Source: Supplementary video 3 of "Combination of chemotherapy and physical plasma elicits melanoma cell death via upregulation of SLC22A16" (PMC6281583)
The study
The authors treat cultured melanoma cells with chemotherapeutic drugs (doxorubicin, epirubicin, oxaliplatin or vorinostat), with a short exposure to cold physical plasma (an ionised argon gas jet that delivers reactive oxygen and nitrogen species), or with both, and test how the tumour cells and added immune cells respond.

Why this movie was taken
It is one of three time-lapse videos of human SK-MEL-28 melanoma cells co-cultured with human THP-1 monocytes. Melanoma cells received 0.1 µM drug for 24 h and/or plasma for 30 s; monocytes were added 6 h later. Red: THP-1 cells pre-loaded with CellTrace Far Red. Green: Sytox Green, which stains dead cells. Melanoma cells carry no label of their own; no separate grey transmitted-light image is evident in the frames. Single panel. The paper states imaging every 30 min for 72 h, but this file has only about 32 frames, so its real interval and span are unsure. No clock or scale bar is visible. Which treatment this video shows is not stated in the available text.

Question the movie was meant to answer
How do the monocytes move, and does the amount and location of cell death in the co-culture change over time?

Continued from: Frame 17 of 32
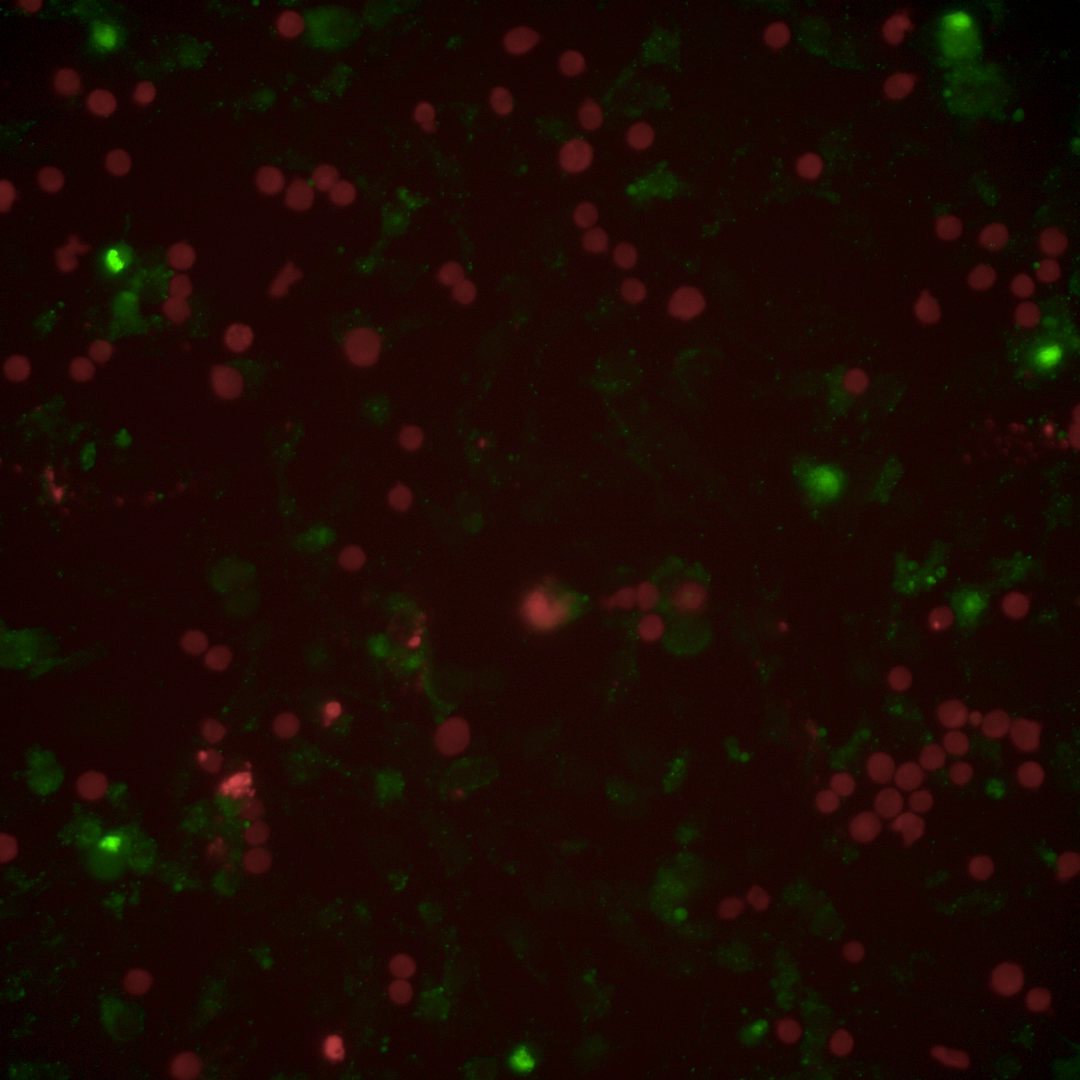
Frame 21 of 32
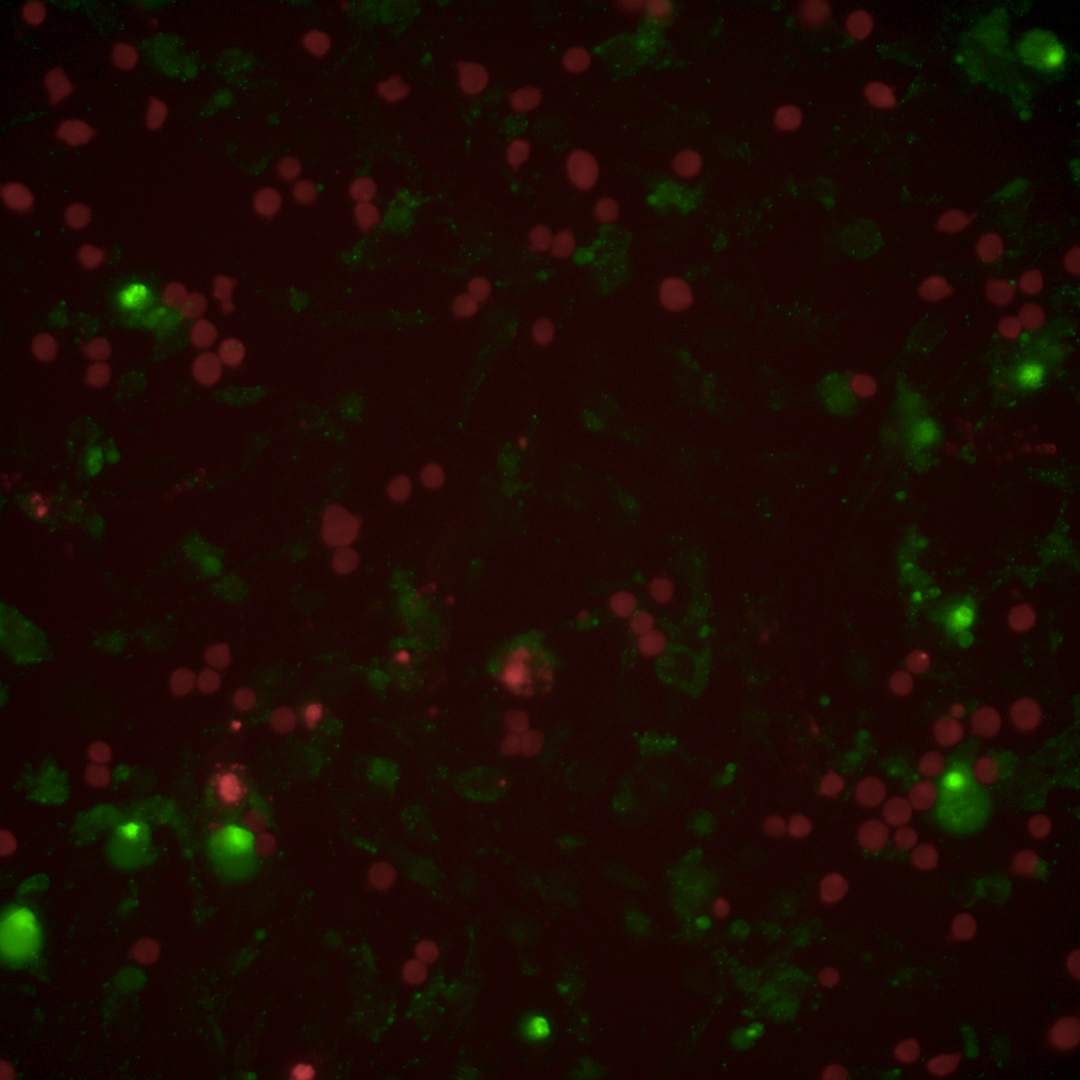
Lytic death now breaks out in unlabelled, presumably melanoma, cells. A faint body beside the lower-right monocyte cluster suddenly takes up strong Sytox, then swells into a smooth balloon with a compact bright focus, probably condensed chromatin. That sequence fits membrane failure followed by osmotic ballooning. A second balloon appears beside the fragmenting lower-left monocyte, where the older dead cell keeps its rounded body and compact focus; the bright left-edge body may have entered from outside.

Monocytes lay beside both new deaths beforehand, so they did not home to them, but contact alone does not kill: the contacted cells right of centre flatten and spread without Sytox uptake. The lower-right cluster loosens, weakening my case for persistent adhesion.

Near the centre, an unusually large round monocyte is replaced within one frame by three smaller ones of unequal size. Together they hold the same CellTrace as the parent, so this is most likely a tripolar division. A faint unlabelled rim now surrounds the granular dying monocyte, favouring engulfment.

The bright cell right of centre travels several monocyte diameters, stretches into a tapered shape and dims as its body spreads, so it is probably a living cell that had rounded up, though passive pulling of a dead one remains possible.

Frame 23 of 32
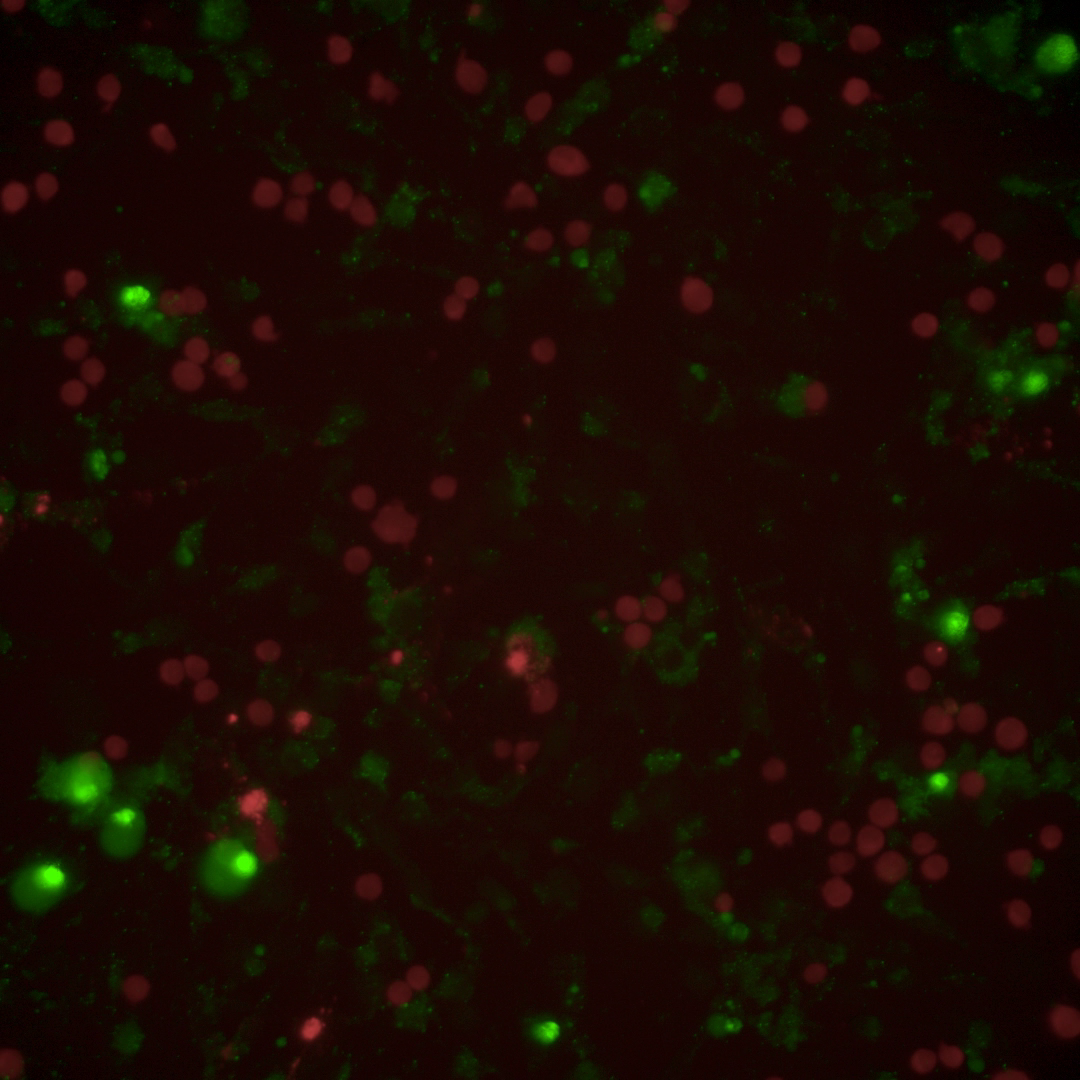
Lytic death spreads in the lower-left group: a faint, granular, presumably melanoma cell abruptly takes up strong Sytox, then swells into a balloon with a brighter focus. Two monocytes lay beside it beforehand and one now overlaps it, so killing on contact is possible, but intrinsic drug or plasma injury would look the same. In the neighbouring balloons the stain sharpens into compact foci at one side, consistent with condensed nuclei displaced by swollen cytoplasm.

The lower-right balloon abruptly collapses, leaving a small bright nucleus in a ragged, granular remnant, so it probably burst. Monocytes still flank it, while the cluster splits, showing no engulfment or added recruitment.

Right of centre, a monocyte and a faint tumour cell travel together without strong Sytox uptake, again showing that contact need not kill quickly. The three probable daughter monocytes stay unequal and separate, one larger and two small, consistent with uneven partitioning in an abnormal division; the CellTrace speck near them was already on a neighbouring unlabelled cell and is not a product of it.

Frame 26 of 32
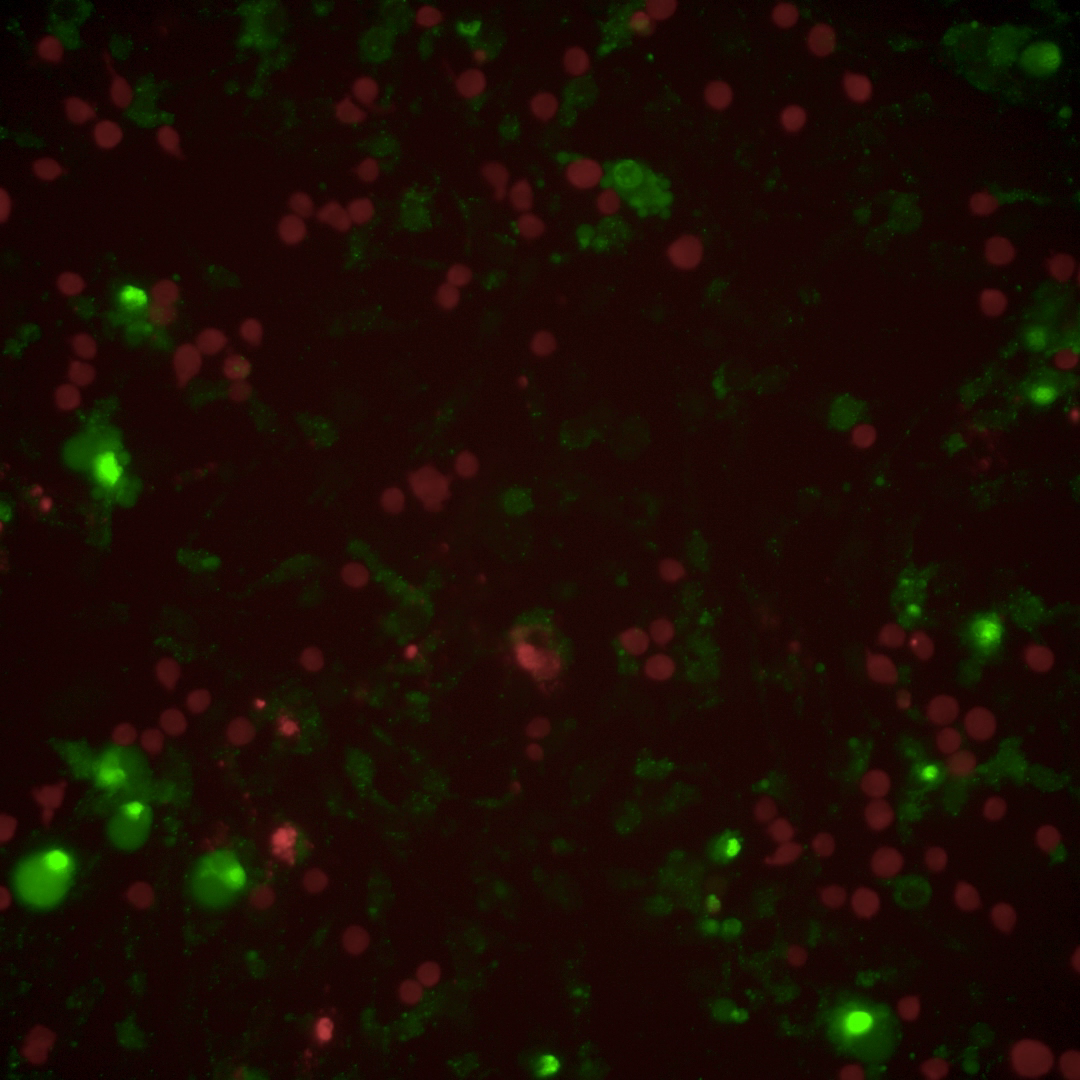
Lytic death is now breaking out at separate sites, probably because melanoma cells injured earlier reach membrane failure independently. On the left, a lobed, probable melanoma cell progressively gains Sytox and swells into several balloon-like lobes with no intact monocyte touching it, so such contact is not needed for killing here. Near the bottom right, another cell abruptly takes up Sytox, then balloons around a bright, probably condensed nucleus, and a smaller cell beside the monocyte cluster also stains. An upper-centre cell touching two monocytes suddenly spreads into a granular, blebbed shape with modest staining, possibly early permeabilisation.

Death is not confined to tumour cells. In the lower part of the field, a small CellTrace-labelled body lying on unlabelled cells loses label as its compact core gains Sytox, probably a monocyte whose own membrane is failing.

Monocytes may be responding to the dead cells: at lower left, a small group strings out into a line reaching a collapsing balloon, the best hint so far of local attraction, though chance remains possible. At upper left, monocytes trail thin tails, consistent with active crawling. The lower-right cluster disperses. The larger presumed daughter monocyte disappears into the broadening central dying one, through overlap or uptake.

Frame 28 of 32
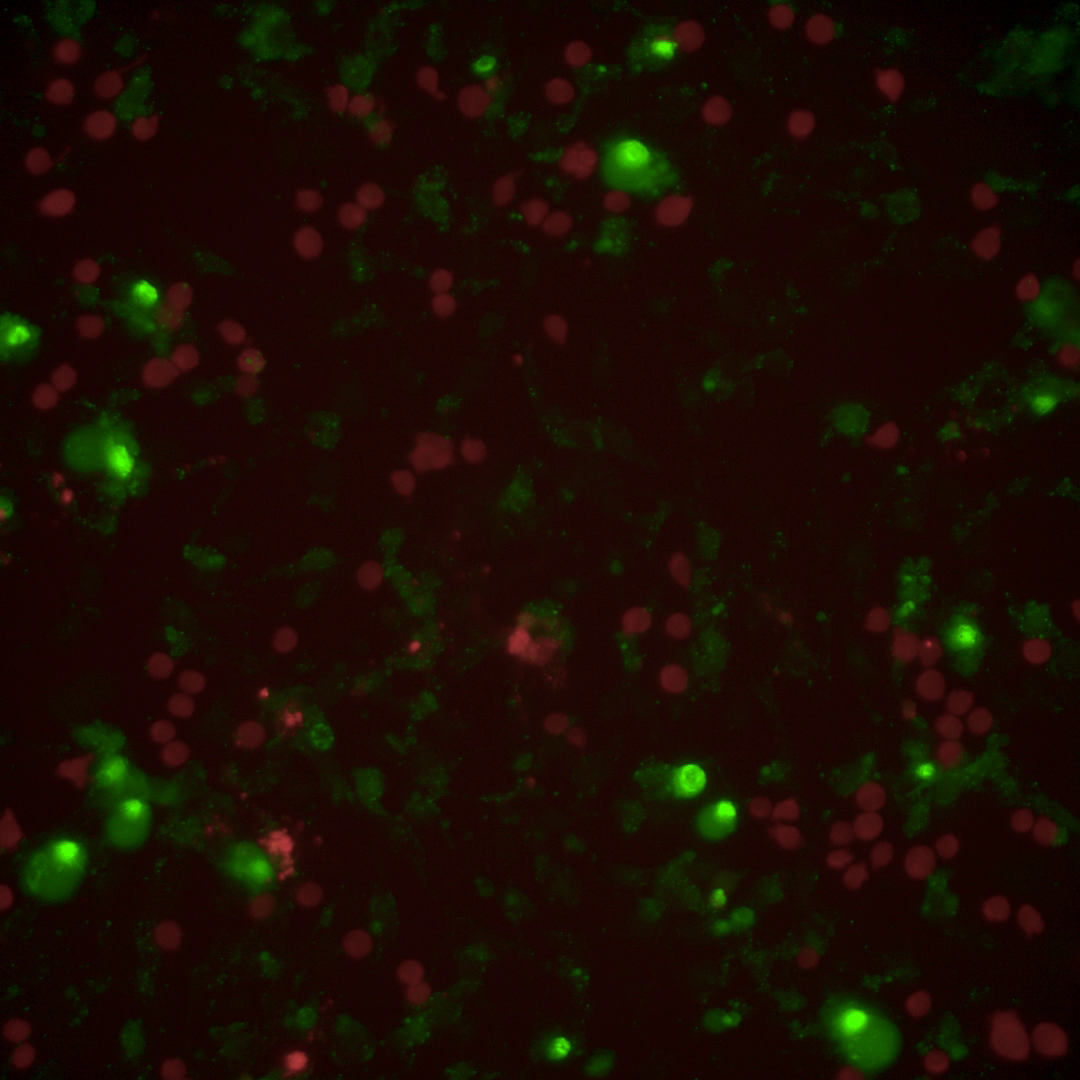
Membrane failure is accelerating among the probable melanoma cells, with several reaching it at nearly the same time, as expected if many carry delayed injury from the same treatment. The upper-centre cell confirms early permeabilisation: its nucleus brightens with Sytox first, then its blebbed body swells into a smooth balloon. The small stained cell left of the lower-right monocytes also balloons. Beside it, another cell abruptly takes up Sytox, its nucleus ring-like, with no monocyte touching it, again favouring intrinsic injury. Two more stain, at the top edge beside a monocyte and near the left edge.

Rounding alone does not mean death: a ring-shaped cell among the lower-right monocytes becomes granular and spreads without strong Sytox uptake.

Monocytes at lower left pull back from the dead cells into their own group, weakening my hint of local attraction. The lower-right monocytes regather, so clustering remains reversible. One monocyte touching the upper-centre balloon becomes lobed, possibly spreading or blebbing, but excludes Sytox.

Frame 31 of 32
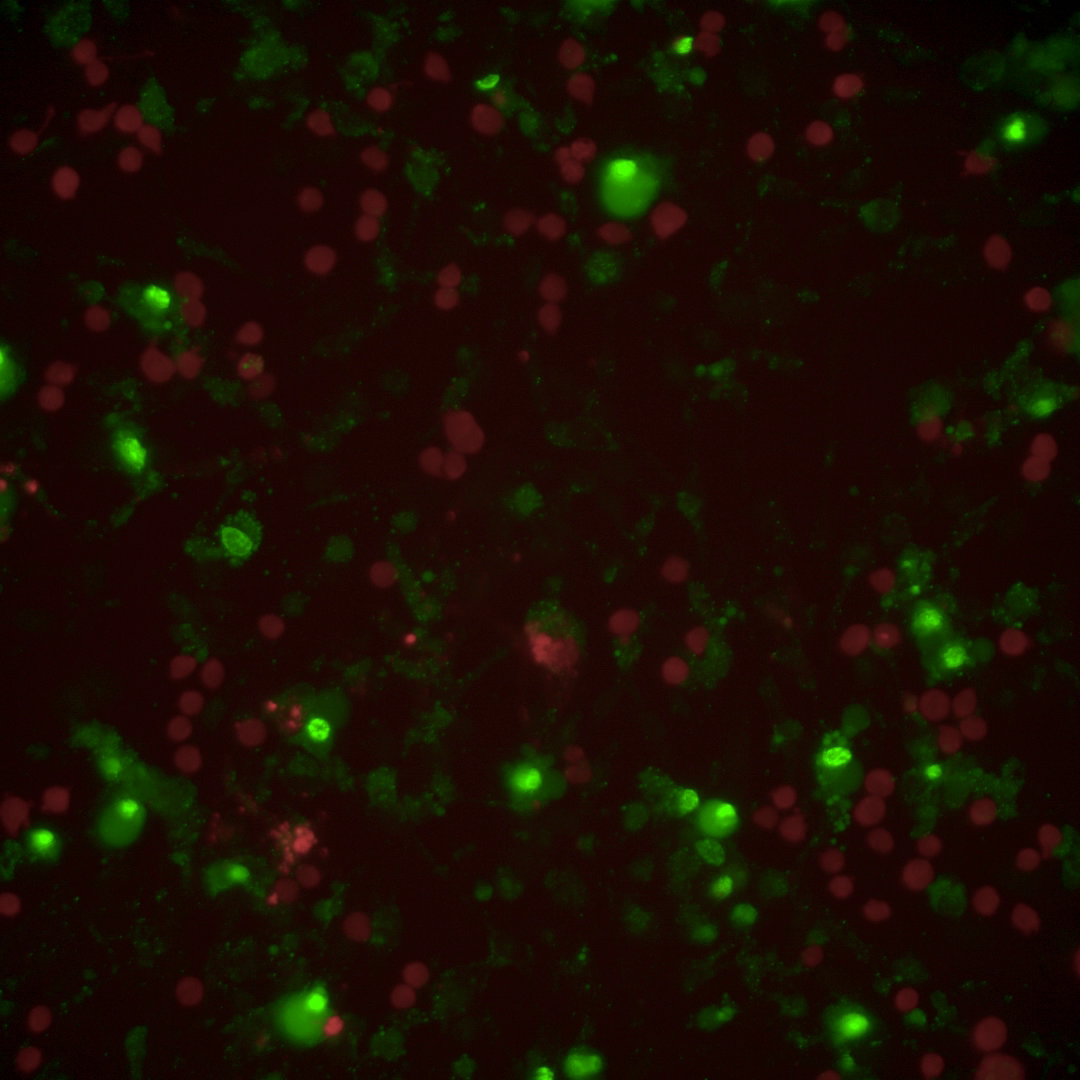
Membrane failure now reaches its fastest pace in this movie, and it remains largely confined to unlabelled, probable melanoma cells. One cell beside the lower-right monocytes shows the order clearly: its nucleus first stains as a textured oval inside a blebbed body, then brightens and compacts as a smooth balloon swells beside it, consistent with permeabilisation preceding osmotic swelling. A lower-left cell that lies with CellTrace debris, probably holding it, follows a similar course, and others stain at the upper right, lower centre and bottom.

Several new deaths lie beside monocytes or their debris, but a spread cell on the left develops a Sytox-positive nuclear rim with no monocyte touching it. Delayed drug or plasma injury therefore remains sufficient as an explanation, while a monocyte contribution elsewhere is possible.

Older balloons at left, lower left and lower right shrink around persistent bright nuclei, probably after rupture or leakage. Most monocytes still exclude Sytox and regroup without converging on these remains. The large lobed one beside the upper-centre balloon separates into at least three smaller bodies with no loss of CellTrace or gain of Sytox, so a second multipolar division is likely, though apoptotic fragmentation is possible. The central dying monocyte also stays Sytox-poor within its unlabelled rim, still favouring engulfment.

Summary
THP-1 monocytes move as loosely attached individuals among adherent SK-MEL-28 cells and proliferate, while Sytox Green marks cells whose membranes fail. From frames 1 to 17, monocytes divided, formed and left small groups without a shared direction. Several CellTrace-rich monocytes shrank or fragmented without strong Sytox uptake, probably through apoptosis. Few cells stained strongly, and some of the early bright ones later dimmed and spread, so they were probably living cells that had rounded up.

Around frames 18–23, lytic death broke out in unlabelled, presumably melanoma, cells at lower left and lower right. From frames 24 to 31 it appeared at many scattered sites and reached its fastest pace. Where the order was visible, the nucleus stained first, then a smooth balloon swelled; several older balloons later collapsed around persistent nuclei. This fits delayed injury that reaches membrane failure cell by cell, probably from the earlier treatment. The treatment is unstated and no labelled untreated control is available, so that cause is inferred. Most monocytes remained Sytox-negative, but at least one lost CellTrace and gained Sytox (frames 23–31). The real frame interval is unsure, so these times cannot be converted to hours. Frame 32 repeats frame 31.

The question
Death clearly increases: about seven strongly Sytox-positive bodies in frame 1 and again in frame 17, around ten by frame 23 and 20–30, depending on brightness cut-off, by frame 31. It starts as isolated cells, appears locally at lower left and lower right, then becomes scattered, mainly in probable melanoma cells. With the same cut-off, the paper's Video 2 rises only from 7 to 15 over 41 frames and Video 1 stays near 3, though their treatments and display settings are also unstated.

Monocytes move individually, and their clusters are reversible. I saw no sustained homing to dying cells; the lower-left line in frame 26 had withdrawn by frame 28. The 19 new deaths after frame 17 lay no closer to monocytes than random spots on unlabelled cells did: a median of about 1.6 monocyte diameters, against 1.3 expected (range 0.8–1.9). Monocyte numbers around seven followed deaths rose briefly from about 3.7 to 4.9 and fell back. So the movie gives no sign that monocyte contact causes most deaths. With so few deaths a small contribution, or killing by released factors, cannot be excluded.

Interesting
Monocytes nearly double during the movie, from about 70 to about 135, and this is mostly division. CellTrace per cell falls by almost half while the total in the field stays constant, and many single cells split into pairs that share the parent's label, mostly in frames 3–10. Counts also double in Videos 1 and 2, so growth is not special to this treatment. One large cell splits into three unequal bodies (frame 21) and another into at least three (frames 28–31), suggesting multipolar mitosis in enlarged cells; the second could be apoptotic fragmentation. High confidence in proliferation, moderate in multipolar division; test with a histone reporter and frequent imaging.

A dying monocyte appears to be inside a tumour cell. The central CellTrace-rich body travels with, and is later rimmed by, an unlabelled cell (frames 17–31), and a tumour cell lying with similar debris itself dies (frames 28–31). In other work, all twelve primary melanoma cell lines tested could engulf cells (PMC10453162). Moderate confidence; test with a melanoma membrane label, confocal stacks and a pH-sensitive monocyte dye.

Ballooning follows nuclear Sytox entry (frames 18–31). In other cells, gasdermin E (DFNA5) cut by caspase-3 turns apoptotic blebbing into such ballooning (PMC5216131), but necroptosis could look alike. I am confident of the sequence, not the pathway; test with a caspase-3 reporter, caspase and RIPK inhibitors, and gasdermin E knockout.

